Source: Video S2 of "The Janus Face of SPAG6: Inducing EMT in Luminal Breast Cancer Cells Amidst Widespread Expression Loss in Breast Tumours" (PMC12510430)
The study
SPAG6 encodes a conserved protein known from the motility of cilia and flagella. The authors measure its expression and promoter methylation in breast tumours, then overexpress it in cultured luminal breast cancer cell lines and examine growth, migration and cell-cell junctions.

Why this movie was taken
It is a wound healing (scratch) assay on the human luminal breast cancer line T-47D. A scratch was made in a confluent culture and the gap filmed at 37°C, 5% CO2. The left side, labelled WT, is control cells; the right side, labelled SPAG6, is cells stably expressing SPAG6, introduced by lentivirus as a GFP fusion. The two sheets face each other across the cell-free gap. Images are greyscale transmitted light; no fluorescent marker is shown. One image every 5 min for about 24 h; the printed clock runs from 00:00:00 to 24:05:00 (h:min:s). Scale bar 100 µm.

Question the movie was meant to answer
Does overexpressing SPAG6 change how T-47D cells move into the gap, compared with control cells?

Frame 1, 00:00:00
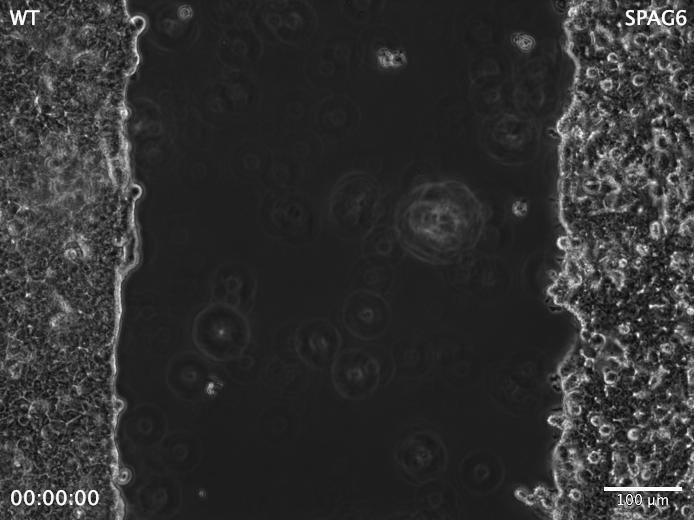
Two epithelial sheets of T-47D cells face each other across bare substrate, and both have just lost neighbours along one side. T-47D is a luminal line that keeps E-cadherin junctions, so its cells normally advance as a connected sheet: edge cells extend Rac- and Arp2/3-driven lamellipodia, grip the substrate through integrins, and pull followers through their junctions. Division and spreading can also push the edge forward over a day. SPAG6 is an armadillo-repeat protein of the ciliary central apparatus that decorates microtubules; in mouse fibroblasts its loss slows migration and alters adhesion, and extra SPAG6 raises acetylated tubulin (PMC4653743). Excess SPAG6 could therefore plausibly alter polarity, adhesion or junctions here. The test is whether it changes the advance.

At time zero the gap is about 550 µm wide, and neither edge shows broad lamellipodia, as expected before cells have polarised. The sheets already differ. Control cells are tightly packed and flat, ending in a smooth, continuous margin with only a few rounded cells. SPAG6 cells form a rougher sheet with many rounded, bright-rimmed cells and an irregular margin with small protruding clusters. Those round cells could be loosely attached, dividing or dying, and the difference might reflect weaker cohesion or simply plating and density. The blurred ringed bodies over the gap lie out of focus and need not belong to either sheet.

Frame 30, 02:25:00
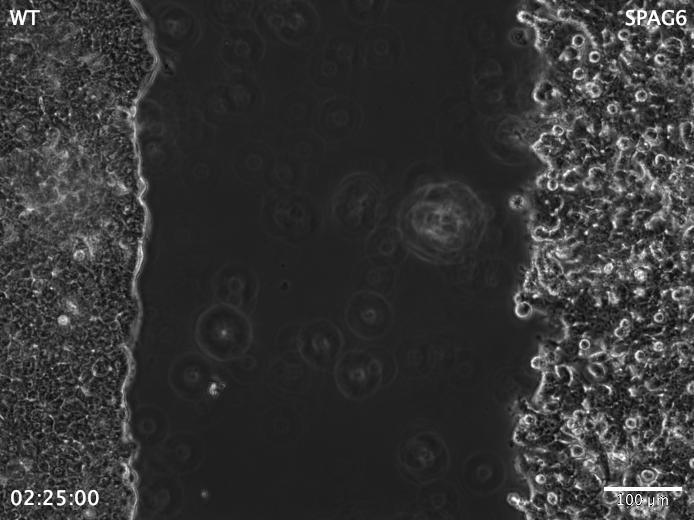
Both sheets have begun to move, and the SPAG6 sheet has moved further. Its margin has advanced about 40-50 µm, against roughly 15 µm for control (nearly 30 µm at its bulges), narrowing the gap to around 480 µm. T-47D doubles in more than a day, so this early gain is mostly spreading and migration. The SPAG6 edge barely advances for the first 50 minutes, then speeds up to about 20 µm per hour, as expected if cells first need to polarise and build adhesions; control creeps at a steady 6-7 µm per hour.

The two sheets also advance differently. Control cells keep a smooth, continuous front with broad, gentle bulges, probably held in line by tight junctions and perhaps marginal actomyosin tension. The SPAG6 margin first smooths as small protruding clusters merge into it, then breaks into lobes with a faint thin fringe, probably lamellae, while one notch stays behind its neighbours. No SPAG6 cell visibly leaves the sheet, so any loosening is partial. Rounded cells persist throughout this sheet, and its different starting state could still contribute to the speed.

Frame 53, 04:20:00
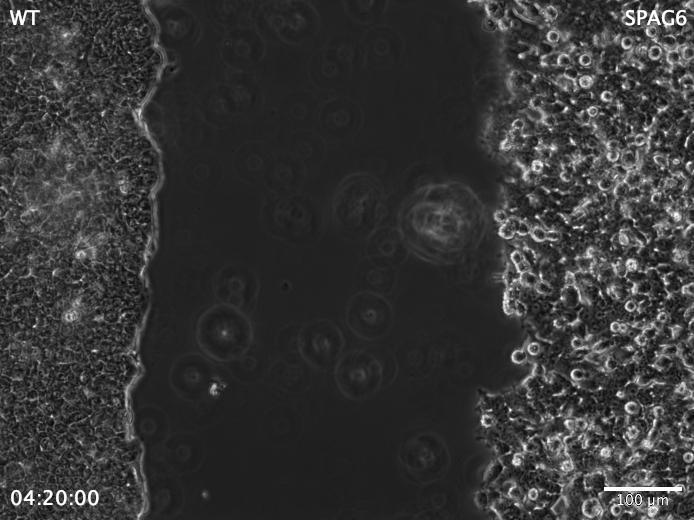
The SPAG6 sheet is still gaining ground faster. Most of its margin moved forward another 30-50 µm, about 20 µm per hour, against about 5-20 µm in total for control, leaving a gap near 435 µm. Flat, dark cells with thin fringes form the leading lobes, so they are probably pulling with lamellae. The rounded cells may mostly sit on or among them: one near the lower lobe's front travels about 50 µm with it, and cells further back shift forward too, which suggests junctions still transmit movement.

Advance is uneven. Thin lamellae spread across part of the old notch, but this stretch gains only about 5-30 µm while the lobe below it outruns it, so the notch widens into a recess. One rounded edge cell becomes a doublet within 20 minutes and then merges into the margin, probably a division, so some rounded cells may be mitotic. One event cannot explain the gain.

The control front is gently wavier but unbroken, consistent with strong cohesion. No SPAG6 cell clearly escapes, so faster collective migration still fits best.

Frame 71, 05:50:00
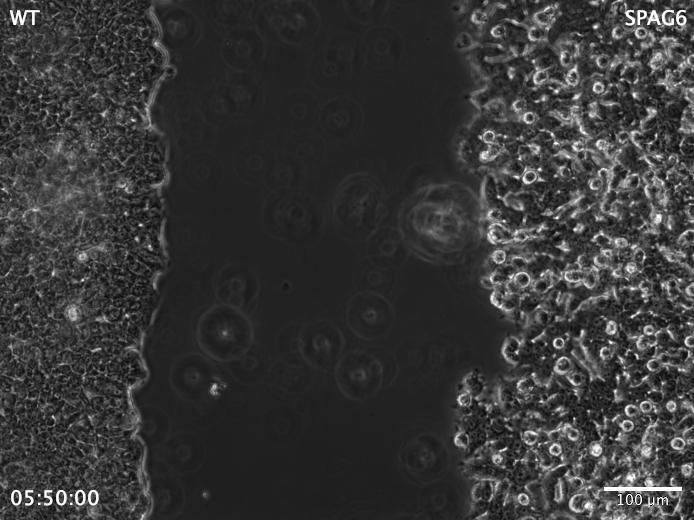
The SPAG6 sheet keeps crawling forward as a lobed but connected front. Its margin gains another 20-45 µm in 90 minutes, against about 5-15 µm for control, and the gap falls to about 400 µm. A rounded cell near the lower lobe's tip moves about 30 µm with the margin at a steady pace, supporting traction by flat cells beneath or beside it.

The recess beside that lobe also advances but does not catch up, so neighbouring lobes are not yet pulling it level. Two rounded cells there become smaller, then join an elongated cell body at the margin, probably by reattaching and spreading. Deeper in the sheet, rounded cells stand further apart with more flat area between them, so flattening may add to the gain alongside migration.

The control front becomes more scalloped, and its bright rim thins in places, probably as edge cells flatten and begin extending lamellae. It remains continuous, and no SPAG6 cell clearly breaks away.

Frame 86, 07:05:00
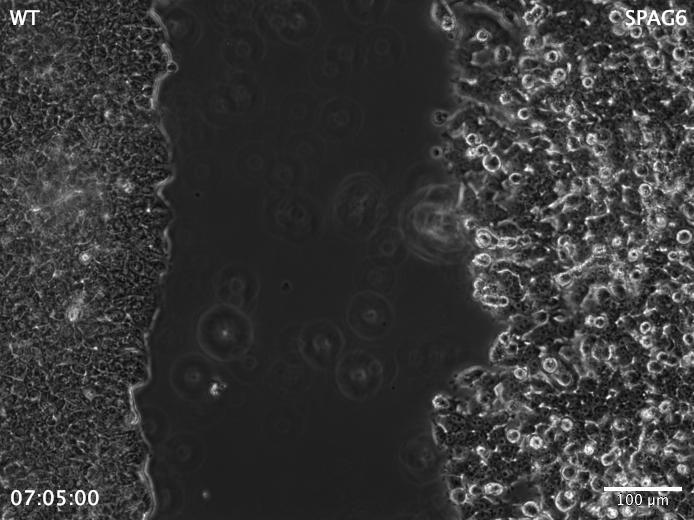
The SPAG6 sheet keeps advancing, with most of its margin gaining another 15-35 µm in 75 minutes while control gains 0-10 µm; the gap is now mostly 360-400 µm. A rounded cell at the lower lobe's front again travels about 30 µm with the margin, and paired rounded cells farther along shift about 20 µm with elongated cells trailing behind. This coordinated shift suggests pulling passes through the sheet.

Edge cohesion now looks less complete. Two small, dark, rounded bodies lie at or just beyond the margin, and one travels roughly 65 µm along it in the last 50 minutes, faster than the front advances. They are probably loosely held cells or cell fragments, perhaps riding on thin lamellae, so they do not establish escape.

One cell just behind the front rounds up and stays bright for at least 35 minutes, perhaps entering mitosis, but no division follows yet. The recess persists while flat, curved cells spread along its flank. Control cells remain a continuous, scalloped front.

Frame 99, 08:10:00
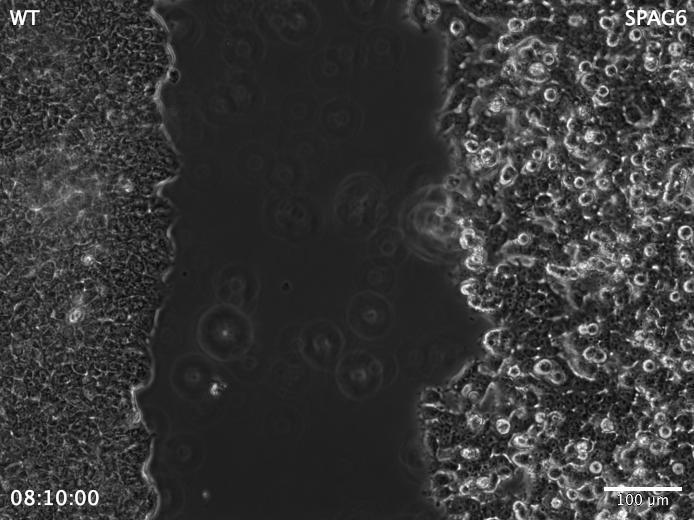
The SPAG6 sheet keeps advancing, and edge cells continue to flatten as it does. Most of its margin gains about 10-25 µm in 65 minutes, against 0-10 µm for control, leaving a gap of roughly 345-375 µm outside the recess. The rounded cell that had travelled at the lower lobe's front loses its bright rim between about 07:25 and 07:35, broadens into a dim oval about one and a half times as wide, and by 08:00 blends into a low margin. It probably spread and joined the traction-generating front; moving beneath a neighbour is also possible.

Beside the recess, a row of rounded cells shortens into compact clusters at the edge, while a flatter area opens behind them, consistent with trailing cells spreading. The recess advances only about 10-20 µm and remains well behind the lower lobe, so the lobes still move partly independently.

The dark bodies near the margin slide farther along it and end up against the sheet, which argues against escape. Control cells add only a small local bulge and remain continuous.

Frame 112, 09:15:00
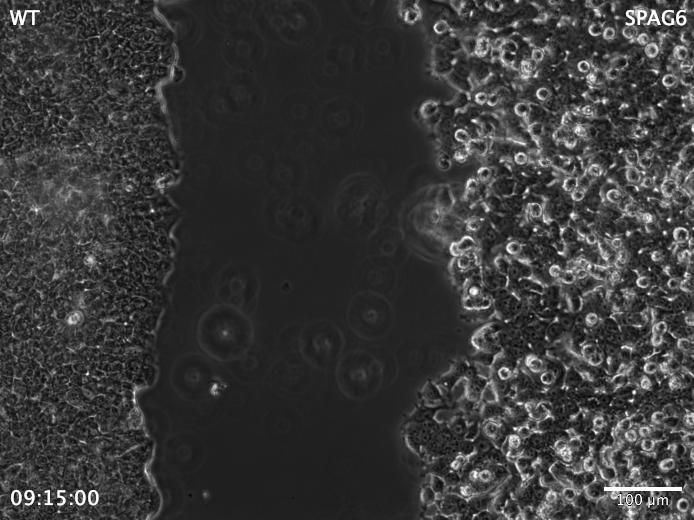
The SPAG6 sheet keeps advancing, and its upper front breaks into lobes while the old recess keeps its depth. Over 65 minutes most of the margin gains 10-30 µm, against 1-8 µm for control, so the gap outside the recess is now roughly 320-360 µm. The lower lobe gains about 20 µm and carries a patch of flat, dark, closely joined cells at its tip, as expected if spread cells generate the traction. The recess gains a similar distance, so it now keeps pace without closing. A pair of rounded cells behind it shifts only 10-15 µm, suggesting that followers move along with some slack.

Higher on the same front, a thin-fringed, fairly even margin breaks late in the interval into rounded projections with a notch between them. Uneven lamella retraction or weaker lateral coupling could explain this, but the projecting cells remain attached. Among the edge clusters a compact cell turns bright by about 08:35, dims and brightens again, and shifts along the neighbouring doublet, so it is probably a loosely held cell rolling over the sheet; dying is possible. Control cells stay cohesive, with scalloping and only slight advance.

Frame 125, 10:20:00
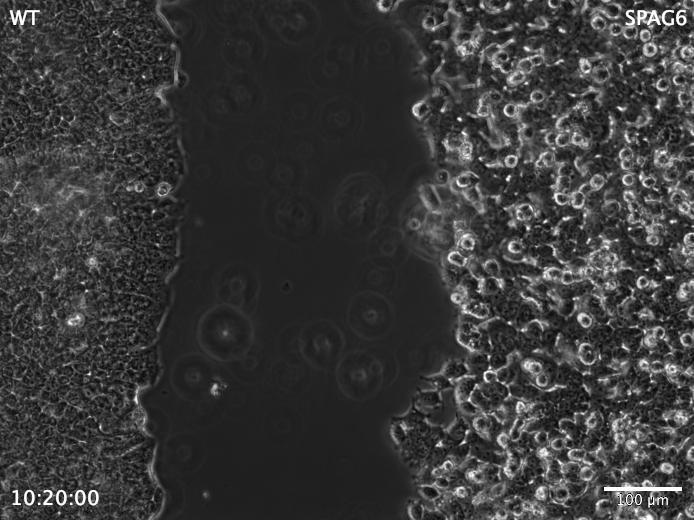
The SPAG6 sheet keeps advancing and refills part of its broken front. Most of its margin gains 5-20 µm in 65 minutes, against about 1-5 µm for control, leaving a gap of roughly 300-340 µm outside the recess. The notch higher on the front fills by about 10:10 with a flat, thin-fringed margin, so that break was temporary, probably closed by lamellae spreading between the projecting cells. Between that stretch and the recess, elongated and rounded cells push further out, but an out-of-focus body over them obscures whether they remain connected.

The compact bright cell beside the recess dims, rebrightens, stretches and reaches the edge by about 10:05, while the doublet next to it was there throughout. It does not divide; it is probably a loosely attached, blebbing cell that roams over the sheet. The lower lobe's tip moves another 10-15 µm, while a smooth pocket opens behind its upper flank, either bare substrate or very thin lamella, suggesting stretch between leaders and followers.

Control cells even out some scallops as their upper front creeps forward, still unbroken. In one notch of that margin a cell rounds up by about 09:40 and stays bright-rimmed.

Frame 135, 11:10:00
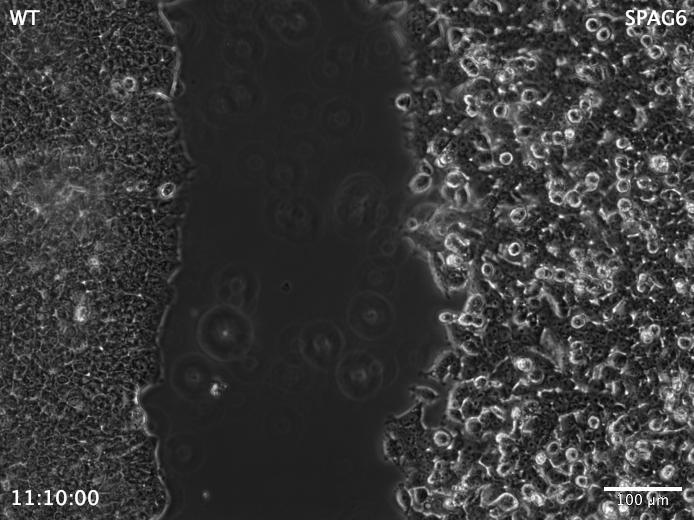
The SPAG6 sheet keeps crawling by spreading its edge cells, gaining mostly 10-25 µm in 50 minutes, against 0-6 µm for control; the gap is now roughly 275-310 µm outside the recess. The upper front leads this time: its rounded edge cell moves about 20 µm with the flat, thin-fringed margin, while the lower lobe's tip gains only about 10 µm. A broad, low margin also spreads along the recess's upper flank, probably as lamella.

Lateral links look weaker at the lower lobe. The pocket on its upper flank appears to open to the gap, leaving an elongated cell between lobe and recess, probably because a bridge tore or retracted under tension. Near the upper front, an elongated edge cell is replaced by a large rounded one around 11:00, perhaps rounding for mitosis or losing grip. A small bright cell or fragment juts from the recess but stays attached.

Control cells remain one continuous sheet. One cell behind their margin rounds up by 10:45 and brightens, possibly entering mitosis, without visible effect on the front.

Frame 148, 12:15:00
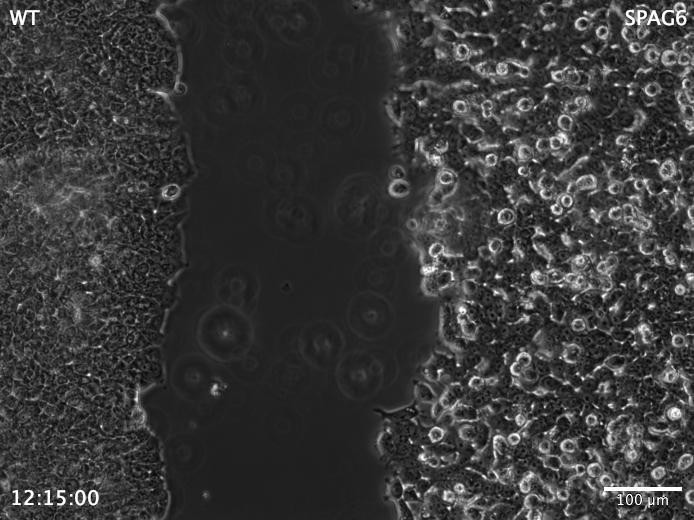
The SPAG6 sheet keeps advancing and closes its most recent break, though the old recess itself gains no ground on the lobes. Most of its margin gains 10-25 µm in 65 minutes, against 0-7 µm for control, leaving a gap of about 255-290 µm outside the recess. Cells fill the pocket beside the lower lobe by about 11:40, so that break was temporary too. The recess flank also flattens into a smoother margin, but the recess and the lobe's main edge each gain only about 10 µm. The lobe extends a thin dark spike, probably a protrusion or a stretched cell edge.

The rounded leader of the upper front loses its bright rim by 11:40 and merges into the margin, probably by spreading. Behind it, cell borders line up along the direction of advance, consistent with pulling through the sheet. The large rounded edge cell lower down elongates, and by 12:05 an unequal rounded pair juts from there; division is possible, but so is loosening of neighbouring cells.

Control cells stay continuous. The cell that rounded up behind their margin loses its rim within five minutes of 11:10 and flattens; no daughters can be made out. The other rounded cell, in the notch at the margin, stays bright without dividing.

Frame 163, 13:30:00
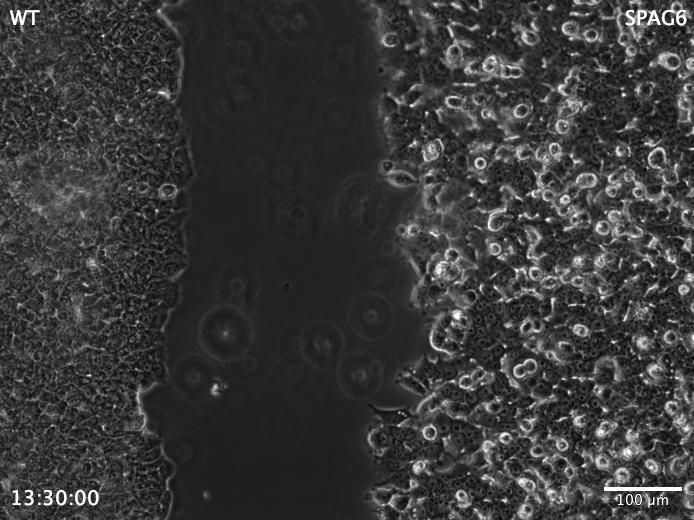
The SPAG6 sheet keeps crawling forward as edge cells convert from rounded to spread shapes. Most of its margin gains about 10-25 µm in 75 minutes, against 0-5 µm for control, leaving a gap of roughly 240-280 µm outside the recess. The larger of the unequal rounded pair elongates from about 12:40 and becomes a flat spindle pointing into the gap, still anchored behind, with the small round body near its tip. Reattachment or respreading after division would both fit.

Beside the recess, elongated cells push out about 25 µm, while the lower lobe's tip gains only about 10 µm and keeps its spike. The recess now has a bowed, thin-rimmed edge, perhaps spreading under tension. Behind it, a rounded doublet stays put without spreading, so it probably rests loosely on the layer beneath.

The control sheet remains continuous. The rounded cell in its marginal notch dims but still has not divided almost four hours after rounding up, which makes ordinary mitosis unlikely.

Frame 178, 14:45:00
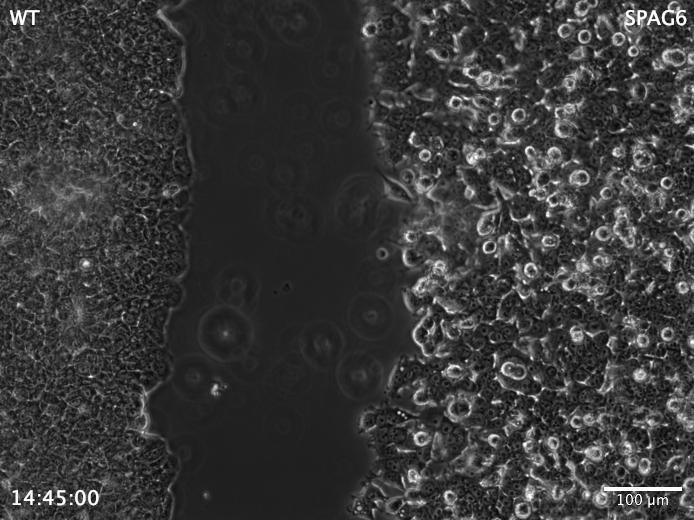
The SPAG6 sheet keeps crawling, and its lagging stretches now gain more than its leaders. In 75 minutes the upper front gains about 5-18 µm and the recess about 20 µm, while the lower lobe adds 0-15 µm; control gains 0-6 µm, leaving a gap of roughly 230-260 µm outside the recess. Cells fill the slot beside the lower lobe, which moves forward more than 20 µm and engulfs the dark spike, so side-by-side spreading again repairs a break. At the recess, still about 50 µm behind the leaders, the bowed edge becomes indented as cells inside it lose their bright rims, probably flattening.

The rounded doublet shifts about 15 µm forward and its rims draw into one oval outline; it is probably carried by the cells beneath. The spindle turns obliquely but stays anchored.

One small round cell or fragment leaves the recess flank and now sits about 25 µm beyond the margin. It is the clearest separation so far, though a thin lamella could still hold it.

The control sheet stays continuous; its rounded notch cell shrinks to a smaller granular oval and loses its halo without visible daughters, so it may be dying or sinking back into the layer.

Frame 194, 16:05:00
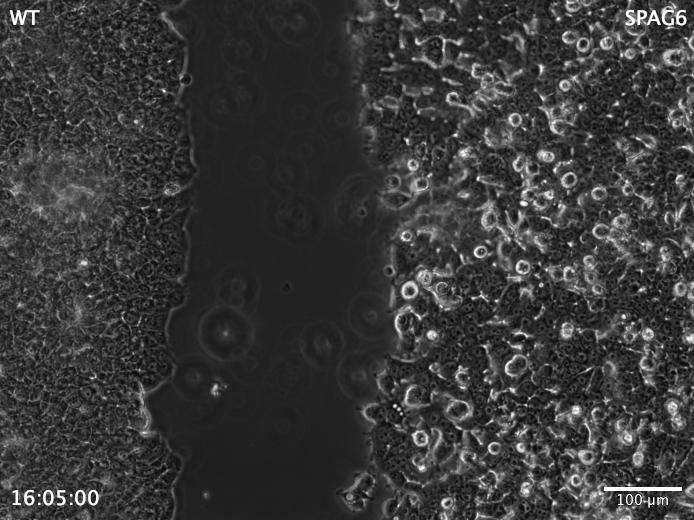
The SPAG6 sheet keeps advancing, but now its former laggards do most of the work. The recess and upper front gain about 15-25 µm in 80 minutes, while the lower lobe's tip hardly moves, so leadership passes between stretches; control gains 0-5 µm. The gap is now roughly 205-245 µm outside the recess.

The spindle cell shortens and broadens into the margin, supporting respreading. Beside the recess, a rounded edge cell rides forward about 15 µm with the front, probably carried by spread neighbours. The oval doublet farther back stays nearly still and draws into a rounder body, so it is probably only loosely coupled to the cells beneath.

The small body lying beyond the recess was not an escape: the margin catches up with it. A cluster below the lower lobe now juts out with a dark gap behind it, the strongest hint of detachment yet, though thin lamellae could bridge it.

The control front stays continuous; a hazy patch behind it brightens, perhaps where cells pile up or dome.

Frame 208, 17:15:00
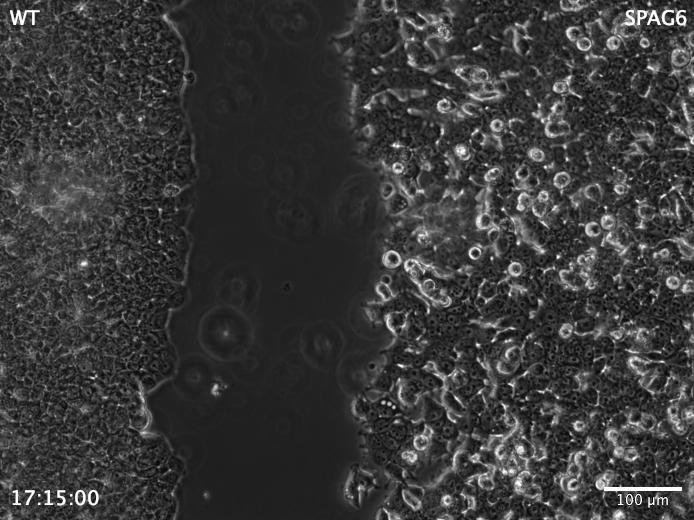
The SPAG6 sheet keeps moving forward as connected cell bodies, now fastest along the old recess's upper flank and at the far end of the upper front. These stretches gain about 20-30 µm in 70 minutes and the rest mostly 7-20 µm, against 0-5 µm for control, leaving roughly 195-250 µm. Three refractile beads in flat cells behind the lower lobe's tip travel about 15 µm, matching the margin, so whole cells are translocating rather than only extending lamellae.

The large rounded edge cell above the old recess slides some 20 µm along the margin between about 16:15 and 16:30, then slows. Passive carriage by neighbours is therefore not the whole story; it is probably weakly attached. A small dark body moves about 35 µm beyond the margin, then travels over 100 µm alongside it before returning by 17:05. It is probably a loose cell or fragment, perhaps riding unseen lamella.

Behind the front, several rounded cells lose their bright rims, probably flattening. The lower cluster, a dark gap still behind it, stays nearly still, arguing against independent migration. Control remains continuous.

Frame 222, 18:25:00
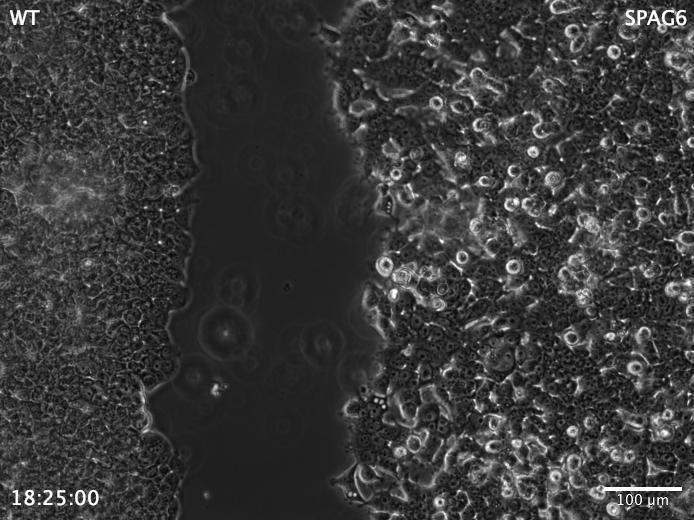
The SPAG6 sheet keeps crawling, and the front reconnects where it looked weakest. The upper front leads, gaining about 10-25 µm in 70 minutes behind a broad, flat, thin-fringed margin, while the lower lobe gains roughly 10-17 µm and the old recess only 2-10 µm; control gains 0-4 µm. A second, shallow bay is left behind higher up, just above the large round edge cell. The gap is now about 180-230 µm outside the recesses, except at the control notch. The beads behind the lobe's tip again move forward about 10 µm, so cell bodies are still translocating.

The lower cluster now extends a pointed process about 15 µm into the gap, and elongated cells occupy the dark space behind it. Followers therefore probably pulled or spread in to rejoin it, weakening the case for detachment.

Below the round edge cell, an oblong edge cell or joined pair first stretches toward the gap, then contracts by about 18:15 and is a compact bright body at 18:25. That is the opposite of spreading; it may be losing its grip or dying. The round edge cell moves only about 10 µm. Deeper in, a ringed cell dims from about 17:50, by flattening or by shifting out of focus. Control remains cohesive.

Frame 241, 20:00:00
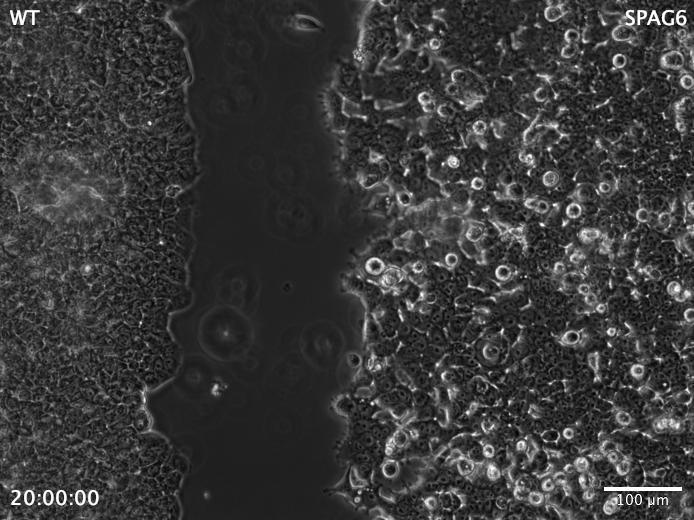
The SPAG6 sheet keeps crawling, and now one cell clearly breaks away. Near the top of the upper front, an elongated edge cell moves about 35 µm into the gap, held by a thin tail until about 19:30; by 19:40 the tail is gone, the cell briefly rounds, and the margin behind it retreats some 25 µm. By 20:00 it is a bright-rimmed spindle with about 50 µm of apparently bare substrate behind it. Its junction probably gave way under tension, with recoil behind; this is the first convincing escape, though a single one.

Elsewhere the front gains mostly 10-20 µm in 95 minutes, and 30-40 µm both below the large round edge cell and in the old recess, which is now nearly level with its neighbours; control gains 0-4 µm. The gap is roughly 180-205 µm across the leading stretches. A dark round body again runs along the margin, covering nearly 190 µm in 65 minutes, too fast to reflect sheet movement. Two granular bodies appear at the edge, perhaps blebbing, dying cells.

The dimmed ringed cell deeper in shows its rim again by 19:30, so it has not spread. Control stays unbroken.

